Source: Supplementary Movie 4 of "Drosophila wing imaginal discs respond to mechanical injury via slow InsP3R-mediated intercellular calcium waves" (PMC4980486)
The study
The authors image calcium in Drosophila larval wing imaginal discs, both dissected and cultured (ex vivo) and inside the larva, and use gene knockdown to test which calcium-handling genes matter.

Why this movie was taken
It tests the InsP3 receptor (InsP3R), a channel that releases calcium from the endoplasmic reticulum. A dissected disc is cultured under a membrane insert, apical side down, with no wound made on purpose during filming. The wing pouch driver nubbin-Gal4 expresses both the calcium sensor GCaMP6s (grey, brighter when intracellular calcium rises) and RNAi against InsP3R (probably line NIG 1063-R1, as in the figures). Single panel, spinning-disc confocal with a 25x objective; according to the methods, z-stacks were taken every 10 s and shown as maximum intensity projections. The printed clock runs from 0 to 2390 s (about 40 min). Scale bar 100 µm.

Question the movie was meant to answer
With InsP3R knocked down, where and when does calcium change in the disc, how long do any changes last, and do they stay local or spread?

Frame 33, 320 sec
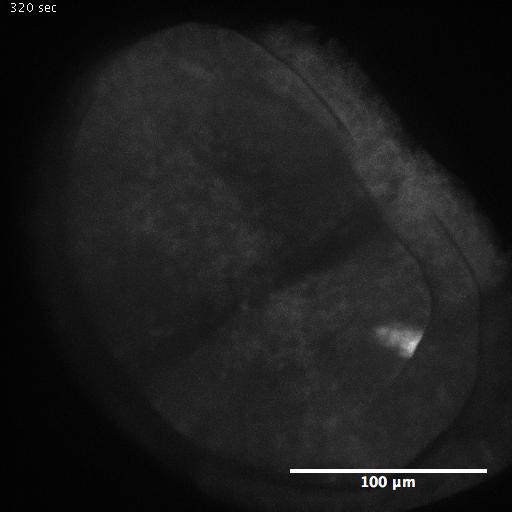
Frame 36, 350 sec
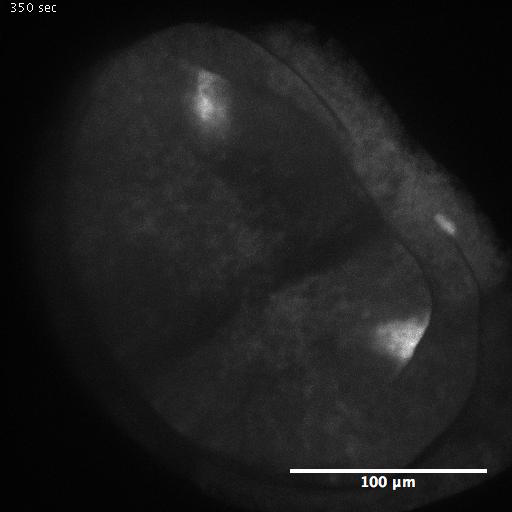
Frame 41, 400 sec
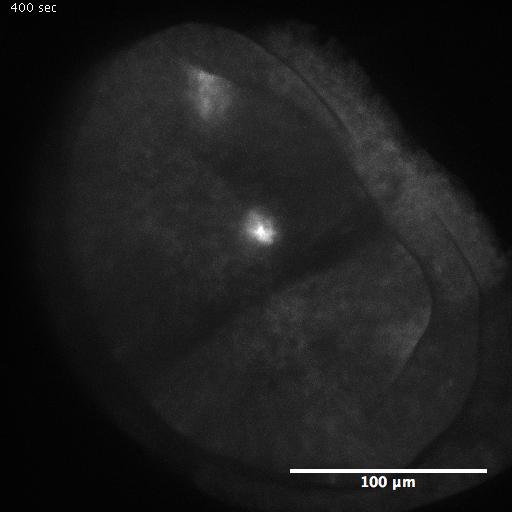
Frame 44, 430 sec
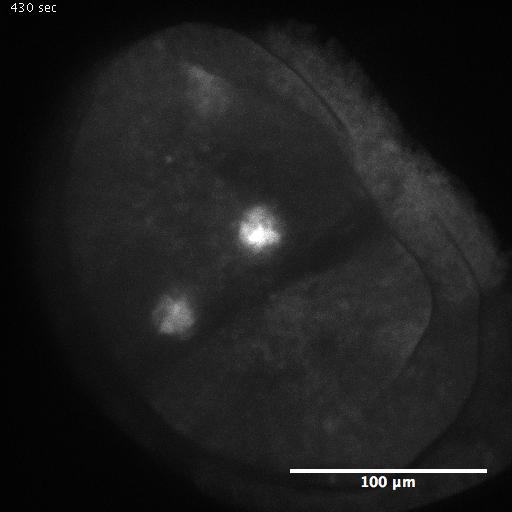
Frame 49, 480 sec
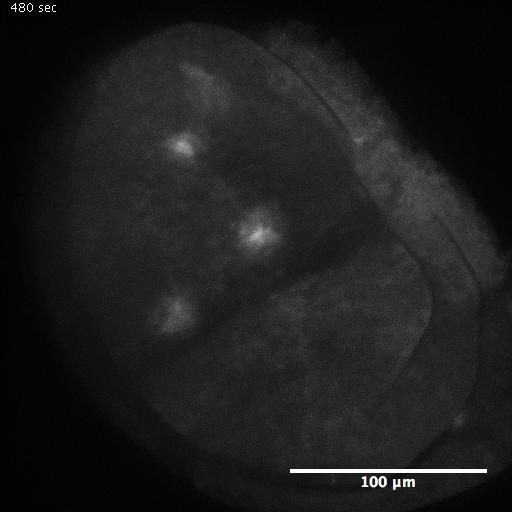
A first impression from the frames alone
Active area grows one-sidedly toward the pouch edge, and other peripheral events drift the same way. Seen: the group at 340-350 s grows almost entirely at the end facing the pouch edge. Its inner end then dims first, so by 400-480 s the signal sits mainly at the outer end. The notes record the same outward bias in the group active at 0-20 s, the broad rise near 110 s, the flashes at 150-190 s and 200-210 s, and the 1850-1860 s group. Compact interior groups spread evenly instead. Inference: messenger transfer may be biased outward near the margin. Alternatively, calcium may rise progressively along the apicobasal axis of tall tilted cells, so that a maximum projection turns an intracellular wave into outward movement. Neither is explained by the background.

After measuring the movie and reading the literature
Calcium bursts creep outward in one pouch sector
In one cultured fly wing disc with the InsP3 receptor knocked down, a calcium burst grew about 12 micrometres toward the rim within 10 seconds and stopped at a sharp line; 11 of 26 bursts shifted outward by more than 2 micrometres and none inward, but most were faint or in one sector, and three bright rim bursts stayed still.

The test that would settle the cause, following the burst through the original z-stacks, cannot be run on this projection. What follows is one disc.

With the InsP3 receptor knocked down, the pouch shows scattered calcium bursts instead of large waves. The first reader saw one grow toward the rim. That is correct. Between frames 35 and 36 its outer limit advances from 39 to about 50 µm while the inner limit hardly moves. Half-rise times are ordered from inside to outside, with a fitted front of 1.3 µm/s. Each end stays bright for about 50 s, so the inner end dims first because it started first. Growth halts at a sharp line, and drift and focus look steady.

The wider claim holds only in part. Of 26 hand-boxed events, 11 shift outward by more than 2 µm and none inward. Within 35 µm of my hand-drawn edge 8 of 14 do so (p=0.005); the named event itself lies just beyond that limit. The effect weakens under scrutiny: without the upper-left sector 3 of 9 exceed 2 µm (p=0.16), and after dropping the focus-affected and dim events 1 of 5 does (p=0.44). Bright rim bursts at frames 33, 99 and 132 do not move. A merged automatic pass finds 9 of 41 large outward shifts and no inward ones, but sideways shifts are also not quite random (p=0.019), so the statistics are not purely about the rim. A probable focus change at frames 11-12 contaminates two cases.

Two explanations are nearly level. A burst may spread between cells from an off-centre start and stop at a fold: the paper reports spreading bursts, and another study finds waves confined by hinge folds. Or the projection flattens movement along tilted cells. The Inx2-knockdown movie bears on this but is mixed: its active cells appear as radial spokes and show no typical drift (174 rises, 51% outward), yet a looser pass gives 30 large outward against 12 inward shifts of 190, and that pass does detect injected outward movement. Outward-biased messenger transfer at the margin is less likely, given the still rim bursts.

The source paper reports burst propagation, speed and duration, marks a moving burst in Supplementary Fig. 3A, and appears to show this burst in Fig. 2a at 90 s steps. I found no direction relative to the rim in Figs 1-4 or the text read. The direction in one disc is all that is left as new.

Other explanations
1. Projection of depth (about 40%): calcium moves along tall tilted cells or curved tissue and the maximum projection shows it as radial movement. FOR: in Inx2 RNAi, active cells project as radial spokes (median 21° from radial, 65% within 30°, n=334); peripheral events here are elongated radially (median 9°, n=14); fast apparent speed and diffuse inner tails fit. In a looser Inx2 pass large rise shifts are 30 outward and 12 inward of 190, an asymmetry that favours this rival. AGAINST: restricted to radial spokes, 174 rises are 51% outward, median 0.04 µm, p=0.63, and the looser pass has median 0.07 µm, p=0.10. A check with 55 injected outward-moving spots recovered 32, of which 29 read outward (median 1.3 µm), so the looser pass can see such shifts; the strict pass was not checked this way. Inx2 cells have intact InsP3R and sampling is 10 s. 
2. Outward-biased messenger transfer near the margin (about 10%). FOR: 11 of 26 outward, 0 of 26 inward beyond 2 µm. AGAINST: bright rim bursts at frames 33, 99 and 132 still; no significant shift outside the upper-left sector (9 events, p=0.16). 
3. Focus change (about 5% for the named event, higher for events at frames 8-24). FOR: step at frames 11-12. AGAINST: 7 of 35 outward and 0 of 35 inward remain without frames 7-23.

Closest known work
Nearest: the source, PMC4980486 (opened): same bursts with propagation, speed, size and duration; what is left as new is only the direction relative to the rim. PMC5317010, Balaji et al. 2017 (opened, passages): pouch waves are confined by dorsal and ventral hinge folds, and in vivo spikes travel a short distance outward from the point of initiation, which means from the start point, not toward the rim. PMC8601605 (opened, passages): spikes, transients, waves and fluttering, with modelling; no radial bias in the passages read. PMC7480841 (opened, passages): the pouch has a curved dome profile, basis for the projection rival; no calcium in those passages. PMC8352588 (search listing only): salivary gland calcium signals start apically; different tissue.

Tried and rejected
First plane fit to the half-rise map gave R2 0.19 with direction -158° and 0.64 µm/s; I suspected neighbouring pixels, and a refit on the connected burst gave R2 0.83. Control wave movie: wave-front pixels were 38-100% outward depending on window and radius, so not used. SERCA RNAi burst, frames 107-110: centroid moves under 1.2 px. The first automatic pass (59 detections) contained duplicates and was replaced by the merged 41. Of the 14 events within 35 µm, two fall on or outside my hand-drawn edge; without them 8 of 12 exceed 2 µm, p=0.003. The upper-left split and brightness cut were made after seeing the data.

